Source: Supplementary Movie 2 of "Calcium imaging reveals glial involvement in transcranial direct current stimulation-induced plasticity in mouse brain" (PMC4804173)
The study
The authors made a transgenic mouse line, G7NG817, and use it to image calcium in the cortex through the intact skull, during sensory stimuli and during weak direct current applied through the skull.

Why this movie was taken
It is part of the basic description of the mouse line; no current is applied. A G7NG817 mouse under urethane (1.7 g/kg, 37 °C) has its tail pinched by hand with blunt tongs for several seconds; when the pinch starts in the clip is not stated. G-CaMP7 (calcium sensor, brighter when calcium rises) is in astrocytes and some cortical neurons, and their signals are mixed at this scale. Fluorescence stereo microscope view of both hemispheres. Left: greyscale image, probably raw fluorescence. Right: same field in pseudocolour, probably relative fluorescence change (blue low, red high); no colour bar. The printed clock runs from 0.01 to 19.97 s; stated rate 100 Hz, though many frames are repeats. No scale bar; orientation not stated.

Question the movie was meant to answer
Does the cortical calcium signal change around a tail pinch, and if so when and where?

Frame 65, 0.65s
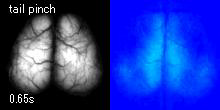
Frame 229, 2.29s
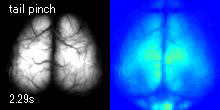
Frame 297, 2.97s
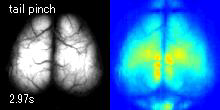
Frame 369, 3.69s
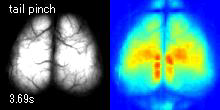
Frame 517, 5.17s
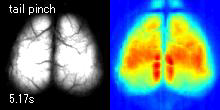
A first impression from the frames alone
Brief bilateral events are absent during the steep climb and return near 6.85 s while the slow calcium signal is still rising. After the first fast medial rise, the notes describe a smooth climb with no discrete event until about 6.85 s. Brief frontolateral events are then noted near 8.45, 9.9, 11.9, 12.6, 15.1, 16.9 and 17.6 s, during late climb, plateau and decline. It is established that a tail pinch under urethane can replace slow waves with an activated, desynchronised cortical state. The gap may therefore mark that state, and the first returning event may mark its end, possibly near pinch release. If so, calcium keeps rising for about 3 s after neurons return to slow-wave activity, which would favour a slow non-neuronal, probably astrocytic, carrier for the late climb. It would also provide an internal clock that the clip otherwise lacks. The main caution is that a steep slope can hide small events.

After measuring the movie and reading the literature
After a pinch, frontolateral cortex alone flickers again
In one clip of an anaesthetised mouse whose tail is pinched, the brain's usual slow rhythm stays strongly reduced to the end, but from about 7 seconds two mirror-image frontolateral patches give brief, mostly weaker-than-usual flashes while the large slow calcium rise is still climbing.

The reader proposed that brief frontolateral events vanish during the steep calcium climb after a tail pinch and return at 6.85 s, perhaps marking the end of an activated cortical state. The tests that would settle the cause (field potential, logged pinch, behaviour, repeats) cannot be run on this single clip.

The events are real. Two mirror-image patches flash together nine times between 6.9 and 19.1 s, seven of them above a strict threshold. Left and right match, and maps of six tested events match the others at 0.90-0.96.

The gap is mostly real. None passes threshold from 0.7 to 6.5 s, while the same detector finds 4-6 in every equal window of Supplementary Movie 1, an unpinched recording with the same vessels. Average-size artificial events put into the climb are recovered 51 of 57 times; half-size ones only 28 of 57. Weak activity does occur near 1.25, 1.7, 4.7-5.05, 5.6 and 6.25 s, and against the later rate alone the gap is only marginally unusual (p 0.03-0.06).

The return is partial and regional. Outside the frontolateral patches, fast variation stays at 0.26-0.43% of baseline in all five windows after 6.4 s; no unpinched window falls below 1.33%. Frontolateral variation is 0.83-1.56%, also below every unpinched window (minimum 2.08%), and only 3 of 9 events reach the unpinched median peak. It wavers too: relative to unpinched it falls to 0.31 at 13.3-16.6 s, under its 0.34 before 6.5 s. So 6.85 s is not the end of the suppression for most cortex, and nothing here dates pinch release.

Published rat recordings under urethane show a tail pinch abolishing slow waves in several areas, so wide suppression is expected; calling it an activated state here is inference. The slow signal does rise until 10.1 s, but its astrocytic nature is already shown in Supplementary Fig. 3, which also reports more frequent neuronal events after the pinch.

The source text and figures I read do not describe the suppression or the frontolateral events. I found no report of a frontolateral-first return in ten searches. What is left as new is small: one clip in which frontolateral cortex is partly active while the rest is quiet. Focal frontolateral peaks are ordinary without a pinch (11 of 23, against 8 of 9 here).

The main rival is reflex face or forelimb movement. Repeated logged pinches, with field potentials in frontolateral and posterior cortex and muscle recordings, would decide.

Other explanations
1. FL events are driven by reflex face or forelimb movement or its sensory return, not by recovering slow waves (0.25). For: focal, bilateral, frontolateral, rest quiet in 8 of 9. Against: FL-weighted maps occur in unpinched Movie 1 (best correlation 0.74). Behaviour not recorded; untested.
2. Bright indicator hides neuronal signals, so suppression is overstated (0.15). For: fluorescence about doubles in display units; colour-to-F0 scaling is my calibration. Against: cortex-wide reduction is present by 0.8-2.2 s when brightness has risen little; posterior and FL have equal slow index at 12 s (0.79) but different event sizes.
3. The gap is chance sampling of sparse FL activity (0.1). For: p 0.03-0.06 against the later rate, post hoc. Against: 0 events versus a minimum of 4 in any equal unpinched window.
4. Steep slope hides the events (below 0.05 for average size). Against: injections and added real Movie 1 activity (sd would be 2.0-2.8% versus 0.95% seen). Half-size events are not excluded.
5. Pulsation, motion or display artefact (below 0.03). Peaks near 11.6 Hz (may be aliased) and 1.9 Hz exist, but FL events are irregular, focal and in both panels.

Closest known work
Nearest: PMC2819047 (opened, passages): tail pinch in urethane rats abolishes Down states and slow EEG in cingulate, S1, visual, parietal and frontal association cortex; measures return after release. Same: pinch removes slow waves widely. Left as new: in mouse imaging, in one clip, FL cortex shows partial activity while the rest stays reduced.
PMC10089924 (opened, passages): awake mouse visual cortex; noradrenaline-driven astrocyte calcium peaks as neurons quieten and cortex resynchronises. Same: astrocyte signal outlasts desynchrony. Differs: awake, one area, no pinch.
PMC6981284 (opened, passages; same laboratory): astrocyte calcium peaks 7-11 s after foot shock or noradrenergic fibre stimulation. Same time scale; no fast cortical events in passages read.
PMC5328594 (opened, passages): spontaneous wide-field motifs, bilateral maps included; no pinch.
PMC2289875 (opened, one passage): spontaneous activated/deactivated cycles under urethane in rat.
PMC9452502 (search hit, not opened): insular spontaneous activity after repeated noxious stimulation.

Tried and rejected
Larger rectangular FL boxes gave poorer L/R agreement; replaced by a mask made from later events, which favours them in both movies; leave-one-out maps and the Movie 1 comparison limit this. Grey panel alone: half or more of pixels saturated in places, so unsaturated pixels or calibrated colour were used. Movies 3 and 4 (10 Hz, current stimulation, other preparations) give no usable test. Aligning Supp. Fig. 3B to find pinch onset failed. Movie 1 is a reference of unknown order, not a pre-pinch baseline. Only every 4th frame was available (25 Hz). My first draft said FL events return at near-normal size; the count (3 of 9 at the unpinched median) made me narrow this.

